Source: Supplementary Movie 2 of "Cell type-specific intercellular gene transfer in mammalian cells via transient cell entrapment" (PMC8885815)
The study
The authors grow two human cell lines together, RPE1 (immortalised, non-transformed pigmented epithelium) and MDA-MB-231 (metastatic breast cancer), each stably expressing its own fluorescent reporter. They ask whether a reporter gene can pass from one line to the other, and what kind of cell interaction that would need.

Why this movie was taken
It is part of the live imaging of the two lines in coculture, with no drug or knockdown mentioned. RPE1 cells express Venus-Parkin (presumably the green). MDA-MB-231 cells carry H2B-mCherry, a histone marker of nuclei (presumably the red to orange), and BFP (presumably the blue). The colour key is not printed; the nature of the bright red or white granules and the uneven blue signal are not explained. One field, 24 frames; the printed clock runs from 00:00 to 11:30, read as hours:minutes, so about 30 min per frame. No scale bar is given.

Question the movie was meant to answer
How do the two cell types behave towards each other in coculture over several hours, and what happens to their positions, outlines and markers where they meet?

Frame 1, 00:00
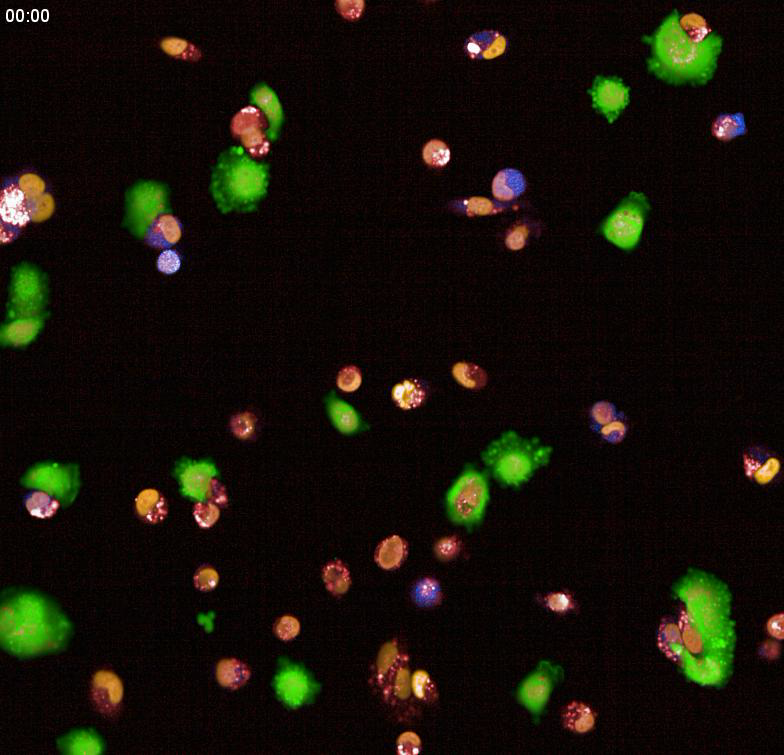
This coculture pairs two human lines that differ in adhesion and motility. RPE1 cells normally spread flat and crawl on broad lamellae, whereas MDA-MB-231 cells are mesenchymal-like, lack classical cadherins [PMC2656544] and invade as single cells. Venus-Parkin fills the RPE1 cytoplasm; Parkin is a ubiquitin ligase that in other work moves onto depolarised mitochondria, so its mostly diffuse signal gives no hint of widespread mitochondrial damage. H2B-mCherry is built into chromatin and marks MDA-MB-231 nuclei, while BFP varies greatly between those cells. The experiment asks whether contact, exchange of cell fragments, engulfment or fusion could bring one line's reporter gene into the other.

The culture is sparse and probably recently plated: most cancer cells are still compact and round, and several RPE1 cells have scalloped, knobbly margins, as cells do when spreading or blebbing. Many cancer nuclei are pushed aside into crescents by a granule-filled cytoplasm. A crescent nucleus also marks the outer cell of a cell-in-cell pair in other cultures [PMC5624876], but most of these cells show no second nucleus inside. Contacts between the lines already exist. One large RPE1 cell curves around a pair of cancer cells, and others cup a single one. In one more, an orange, granular nuclear area lies within the Venus outline. It could be an engulfed or overlying cancer cell, or a cell carrying both markers; one projected frame cannot separate these, and none proves gene transfer.

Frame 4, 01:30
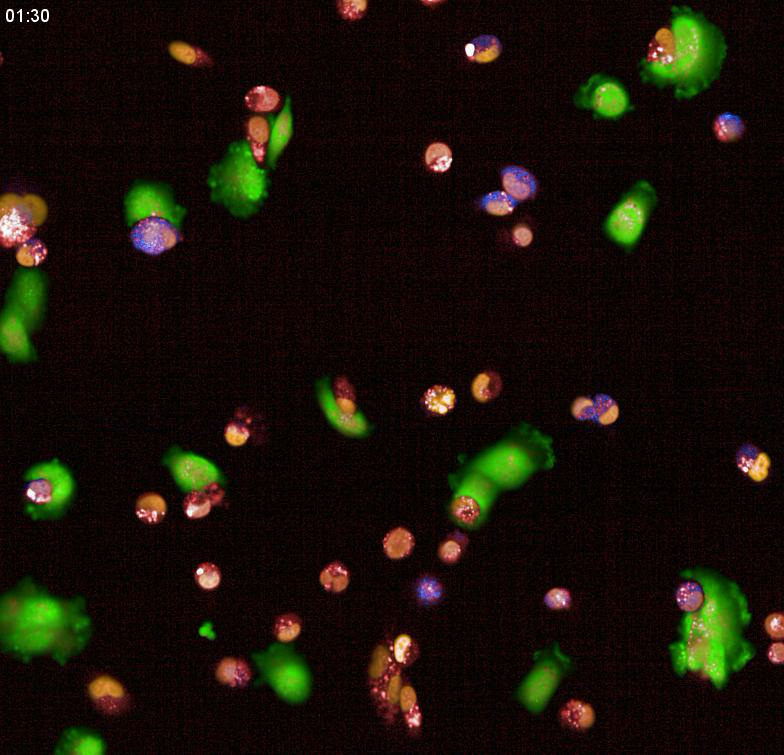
The RPE1 cells are spreading and beginning to crawl, and this brings them around the cancer cells they touch. Several knobbly margins have given way to thin, ruffled lamellae, probably through branched actin growth at the edge, and two neighbouring RPE1 cells now abut.

The contacts deepen within 90 minutes. The RPE1 cell that cupped one cancer cell now surrounds it in projection, and another bends around a cancer cell that has newly reached it. In the large RPE1 cell, one of the paired cancer nuclei now lies within the Venus outline, while its BFP-positive partner rounds up at the edge. Partial engulfment, invasion beneath or simple overlap could each explain this.

The granular H2B-mCherry body noted earlier moves to the far end of its RPE1 cell and gains a sharp round border, favouring a separate cancer cell over a double-marked one. Elsewhere two BFP cells come together into one rounded outline, by overlap, cell-in-cell entry or fusion. No reporter transfer is evident.

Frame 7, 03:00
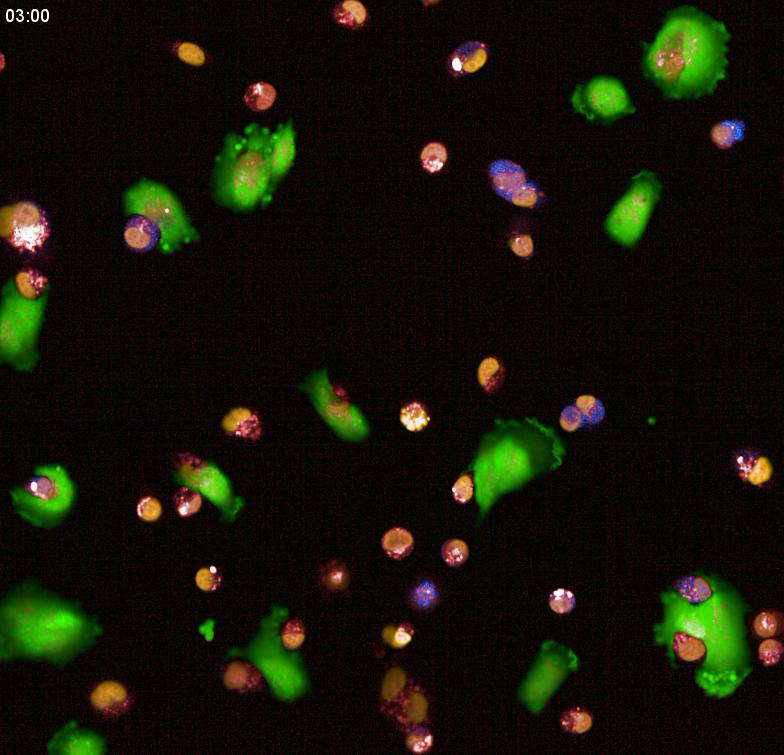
The RPE1 cells and cancer cells now run through two kinds of encounter, one deepening and one reversible. At the uppermost large RPE1 cell, a cancer nucleus that sat in a notch at its rim is covered by 02:00 and now lies centrally, ringed by Venus. At the paired RPE1 cells, an elongated cancer cell rounds up beside them and returns to their edge. It then disappears as a separate outline while an H2B-mCherry patch appears inside the Venus area, all within about an hour. The RPE1 margin there bulges into large blebs, suggesting cortical contraction or a cell squeezing in. The two BFP cells that had shared one outline also part: one stays in a cup at the RPE1 margin, and a second H2B-mCherry patch appears inside that RPE1 cell, so they were stacked, not fused.

Other contacts come undone. The granular body followed earlier now sits outside its RPE1 cell, which has pulled in that end, confirming a separate cancer cell. That RPE1 cell and its neighbour meanwhile close into one Venus outline, by tight overlap or fusion. In the large cell holding two, the lower nucleus now fills a sharp, Venus-free notch at the side, so its earlier overlap was probably not stable engulfment.

No clear reporter transfer has appeared.

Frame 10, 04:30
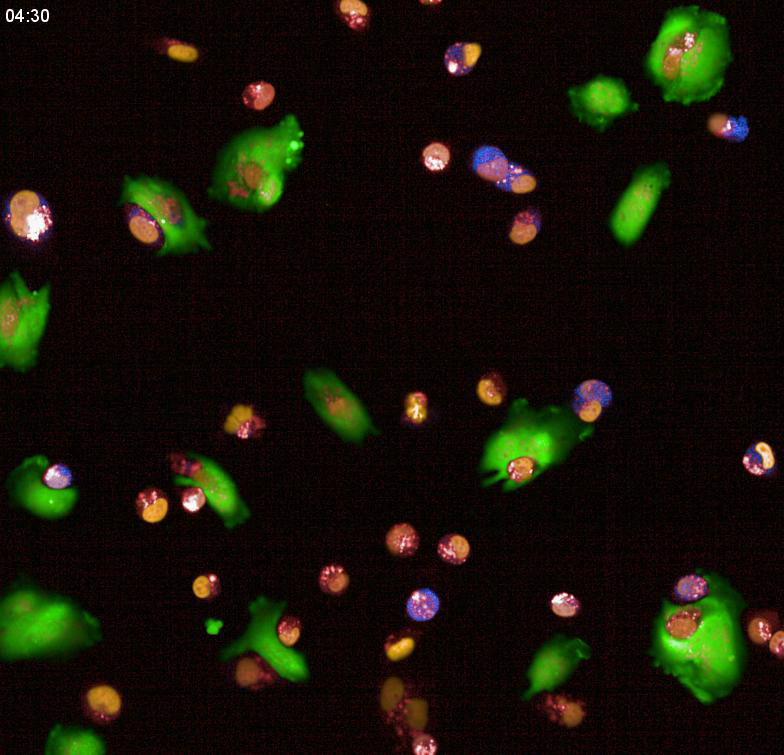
The RPE1 cells are closing around more cancer cells, and the shape changes suggest that they take an active part. In the large RPE1 cell holding two, Venus-filled arms extend past the notched cancer cell, which elongates between them, and by 04:30 they meet and ring it. Its BFP-positive partner stays at the rim.

The central RPE1 outline, formed by two cells, meets again the granular cancer cell it had just released. Between 03:30 and 04:30 its tail shortens and forks as that same cancer cell passes back inside the Venus outline, still rounded and sharply bordered. That border argues against cytoplasmic mixing, but engulfment, entotic-like invasion and overlap remain possible. At the left edge, where two RPE1 cells had lain side by side, another cancer cell loses its separate outline while an H2B-mCherry patch appears in the Venus area. It may have slipped between or beneath them.

Enclosure is still reversible: the RPE1 cell that ringed one cancer cell opens into a crescent, leaving it at the mouth. The uppermost cell keeps its enclosed nucleus. Away from any RPE1 cell, one cancer cell whose chromatin was already lobed shrinks to a compact bright mass by 04:00, perhaps dying. I see no clear reporter transfer.

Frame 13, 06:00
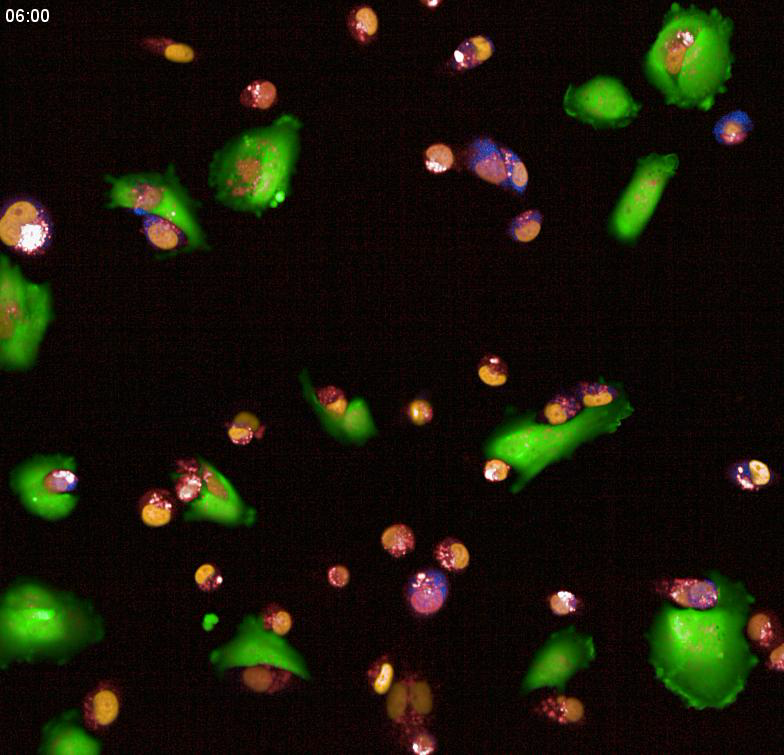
The cancer cells are now leaving RPE1 cells more often than they enter, so much of the enclosure seen so far is temporary. In the large RPE1 cell holding two, the ringed cancer cell moves out within about 30 minutes to join its BFP-positive partner at the rim, and the Venus area closes behind it. The guest of the two central RPE1 cells first flattens, rounds up again in a notch, then sits outside at the rear by 06:00, its nucleus and granules intact; this is its second release. Meanwhile, their joint outline stretches toward two BFP cells, which separate from one outline and line its leading flank.

In the elongated RPE1 cell nearby, an H2B-mCherry patch resolves by 05:30 into a cancer cell in a deep cleft, so overlap or enclosure can mimic double labelling. Release from a shallow pocket or crawling out from beneath fits better than digestion.

Other contacts persist or deepen: the left crescent-shaped RPE1 cell closes around its cancer cell again, and the uppermost cell keeps its nucleus. In the small RPE1 cell nearby, a cancer nucleus comes to lie within the Venus outline by 06:00. The released cells show no clear Venus gain.

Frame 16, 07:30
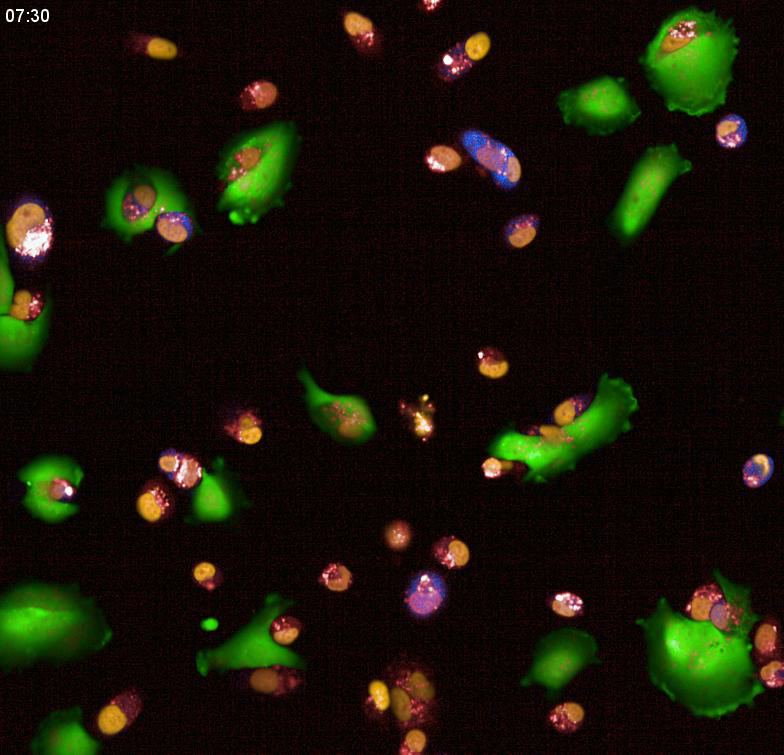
The RPE1 cells keep covering and uncovering cancer cells, now in both directions at once. The tailed RPE1 cell shows the fastest entry: its cancer cell sits in the deep cleft, begins to slide under or into the cell body by 07:00, and by 07:30 only its nucleus and granules show through a continuous Venus area. Engulfment, invasion and overlap remain possible. The RPE1 cell at the upper left, already holding a BFP-positive guest as a blurred patch, rounds up, and from 06:30 that guest sits in a sharp, Venus-poor area, which argues against fusion.

At the left edge, the cancer cell that had shrunk to an H2B-mCherry patch regains a distinct outline from 06:30, lying between two RPE1 cells, so it was hidden, not destroyed. In the small RPE1 cell, the nucleus covered at 06:00 is outside by 07:00. The lower-right RPE1 cell keeps an arm along its pair, and the central outline bends around its two flanking cells, one of which begins to overlap it.

The free cancer cell that had compacted breaks into bright fragments by 07:00, resembling apoptosis. RPE1 cells can eat dead cells in other work [PMC10356898], but no RPE1 cell touches this one, and no uptake or reporter transfer is evident.

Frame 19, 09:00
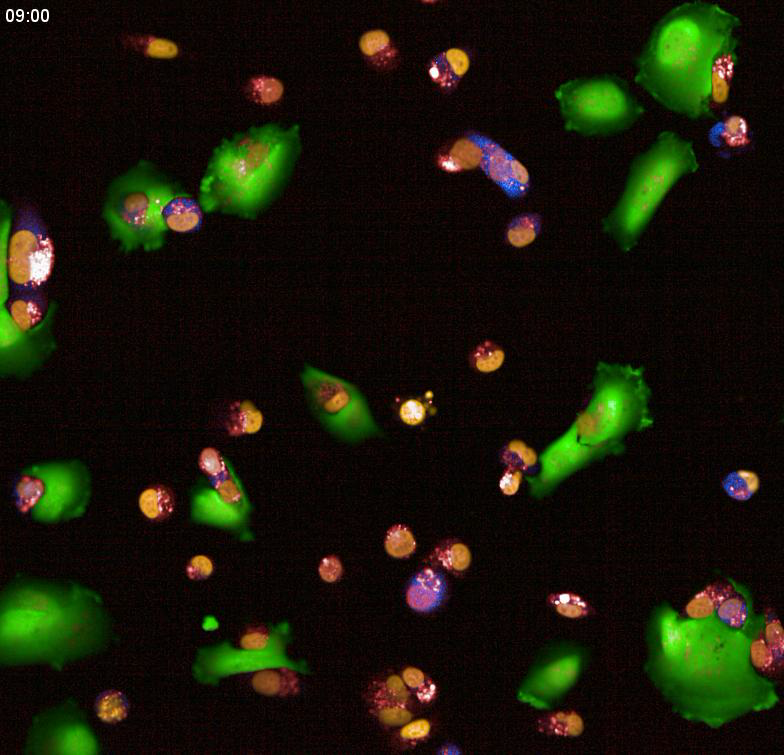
The RPE1 cells release some cancer cells and cover others, and even the longest-held guest turns out to be free to leave. In the uppermost RPE1 cell, the cancer cell covered since about 02:00 shifts to one side by 08:30. By 09:00 it lies stretched along the rim, nucleus and granules intact. The host's own nucleus, now in clear view, shows no more H2B-mCherry signal than those of its RPE1 neighbours, so about six hours of enclosure need not mean digestion or fusion. At the left, another cancer cell crosses from the mouth of its crescent-shaped RPE1 cell to the opposite edge in about an hour, stretching across the cell body at 08:00, which fits passage beneath or over it better than a sealed vacuole.

The central RPE1 outline thins and retracts its tail, probably by actomyosin contraction, leaving cancer cells clustered behind it. A flanking nucleus comes to lie within it, beside a dark seam that opens by 09:00 and is probably the border between its two RPE1 cells. In the tailed RPE1 cell, the guest regains a sharply bounded, Venus-poor area, which argues against cytoplasmic mixing. The dying free cell rounds into a bright body with small fragments nearby. At the lower left, a free cancer cell condenses its chromatin into threads by 08:30, fitting entry into mitosis. No reporter transfer is evident.

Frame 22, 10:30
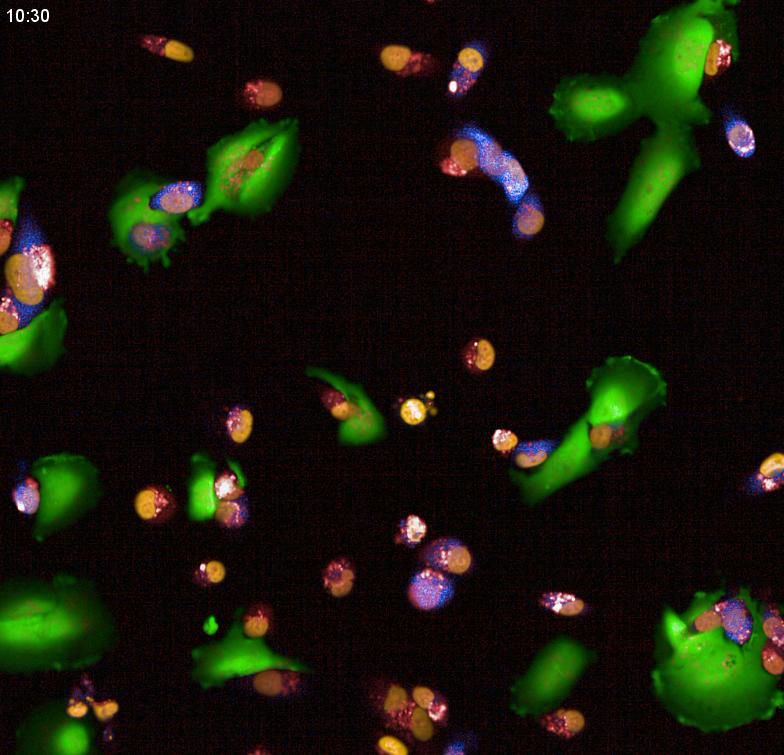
The RPE1 cells keep their contacts with cancer cells but not their enclosures. In the tailed RPE1 cell, the guest shifts to the margin by 09:30 and is outside at 10:00; by 10:30 the RPE1 cell has begun to reach around it again as a hook, with one thin arm passing along a cancer cell whose nucleus is intact. The small RPE1 cell holding two wraps them, then by 10:30 both sit between its body and an apparently separate Venus strip. Such stretching could probably pinch off fragments, but detachment is not shown. The leftmost cell's guest stays at its outer edge, while at the central outline the flanking nucleus moves into a notch at the rim, along the seam between the two RPE1 cells. The lower-right RPE1 cell, in contrast, raises arms on both sides of its pair.

The uppermost RPE1 cell abuts two RPE1 neighbours in turn, suggesting adhesion; continuous Venus does not prove fusion.

At the lower left, the mitotic cancer cell has two chromatin masses by 10:00, still joined by strands as in anaphase, and two daughters with compact nuclei are moving apart by 10:30. Another free cell shrinks irregularly by 10:00, perhaps dying. BFP brightens in isolated cells too, all at once at 10:30, so probably an imaging change. No reporter transfer is evident.

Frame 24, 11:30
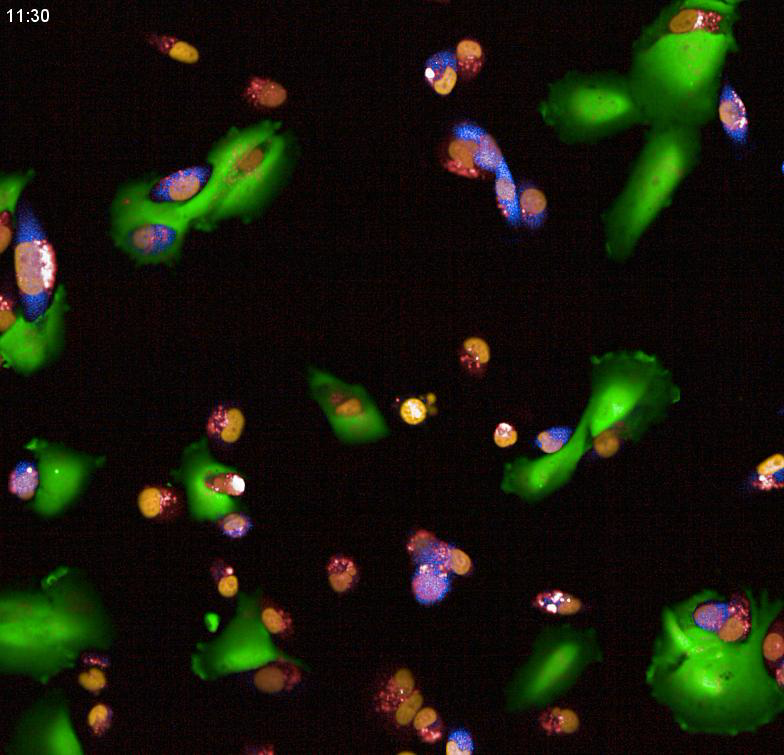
The RPE1 cells end the movie still covering and releasing cancer cells. The hooked RPE1 cell re-covers its guest within 30 minutes, and by 11:30 that nucleus lies intact inside a continuous Venus outline. In the small RPE1 cell, the separate-looking Venus strip is gone by 11:00, so it was probably an arm that retracted, not a shed fragment. That cell then wraps one cancer cell in a sharply bordered, Venus-poor cleft, leaving the partner outside. The lower-right RPE1 cell closes its arms around both members of its pair, the widest enclosure of the movie, and the uppermost cell again surrounds its guest in projection with a thin lamella. Meanwhile, the central outline narrows to a neck between two bright cell bodies as its flanking nucleus moves out to the rim, as expected if the two RPE1 cells are drawing apart. At the upper left, two RPE1 cells become joined by a broad Venus bridge beside a sharply bounded BFP-positive cancer cell.

At the lower left, the dividing cancer cell yields two separate cells with rounded nuclei, supporting mitosis. The bright dying cell stays uneaten, with no RPE1 cell touching it.

Over 11.5 hours, contact is close, repeated and mostly reversible. It could give reporter exchange many opportunities, but this movie shows no clear transfer. Fusion is not demonstrated, and projection cannot separate entry from overlap.

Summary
RPE1 cells spread and crawl on broad lamellae, their Venus-filled area roughly doubling over the movie, and smaller, mostly rounded cancer cells become cupped, covered or cleft into them. At 00:00 contacts already exist, although many RPE1 cells are compact and knobbly. From 01:30 to 04:30, spreading RPE1 cells wrap neighbouring cancer cells with Venus-filled margins, and several nuclei come to lie within Venus outlines. By 06:00 two cancer cells, at the lower-right and central RPE1 outlines, are outside again with intact nuclei; the central one had already been released by 03:00 and taken in again by 04:30. The uppermost RPE1 cell covers its guest from about 02:00, loses it to the rim by 09:00 and surrounds it again by 11:30. The tailed RPE1 cell covers a cancer cell by 07:30, lets it out by 10:00 and re-covers it by 11:00. The lower-right cell rings both its cancer cells by 11:30. Reversibility on a 30-minute scale fits shallow pockets or movement beneath, over or between RPE1 cells better than digestion. Actin-driven spreading and contractile retraction probably power this. One free cancer cell compacts by 04:00 and fragments by 07:00; another enters mitosis by 08:30 and is in anaphase at 10:00.

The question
The movie answers partly. It clearly shows close, repeated contact in which RPE1 cells change shape around cancer cells and both exchange positions. The uppermost pair (03:00, 06:00, 09:00, 11:30) and lower-right group (04:30, 06:00, 11:30) show this best. Sharp, Venus-poor borders around several guests, released cells without clear Venus gain, and an uppermost RPE1 nucleus no richer in H2B-mCherry signal than its neighbours' after about six hours of cover, argue against cytoplasmic mixing in those encounters. H2B-mCherry nuclei within Venus outlines are not proof of transfer, because projection cannot separate engulfment, invasion, overlap or fusion. The release is not decisive either: in MCF7 entosis 4 of 13 inner cells left alive or intact, and the later stages lasted more than a day [PMC5624876]. I saw no demonstrated fusion or reporter transfer. Genetic transfer would require following descendants that keep expressing both markers, and a control with conditioned medium, since vesicles alone carried a GFP gene between other human cells [PMC6881383].

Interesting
First, three of the places where cancer cells vanish from view hold two RPE1 cells, not one. At the left edge a hidden cancer cell reappears between two RPE1 cells by 07:30. The central outline, two cells at 00:00, shows a seam beside a nucleus at 09:00 and a neck at 11:30. In the upper-left pair an H2B-mCherry patch persists from 03:00 to 11:30, but lies in a Venus-poor cleft, at the rim by 08:30. Cancer cells may slip into seams between RPE1 cells; confidence is moderate for the left edge, low elsewhere. Confocal stacks and two-colour RPE1 membranes would test it.

Second, many cancer cells hold bright granules beside bent, crescent-shaped nuclei, already at 00:00. These could be lysosomes keeping acid-resistant mCherry, swallowed material or autofluorescence. RPE1 cells that touch no cancer cell also show faint granules, so part of the signal need not come from the cancer reporter. Lysosomal dyes, unlabelled controls and electron microscopy would help.

Third, a small Venus-positive body lies near an RPE1 cell throughout, apparently without uptake, while live cancer cells are repeatedly covered. RPE1 cells can eat dead cells in other work [PMC10356898], so covering here may depend on guest motility or adhesion and not on scavenging. Confidence is low, from one example. Adding labelled fragments, or blocking actomyosin separately in each line, would test this.

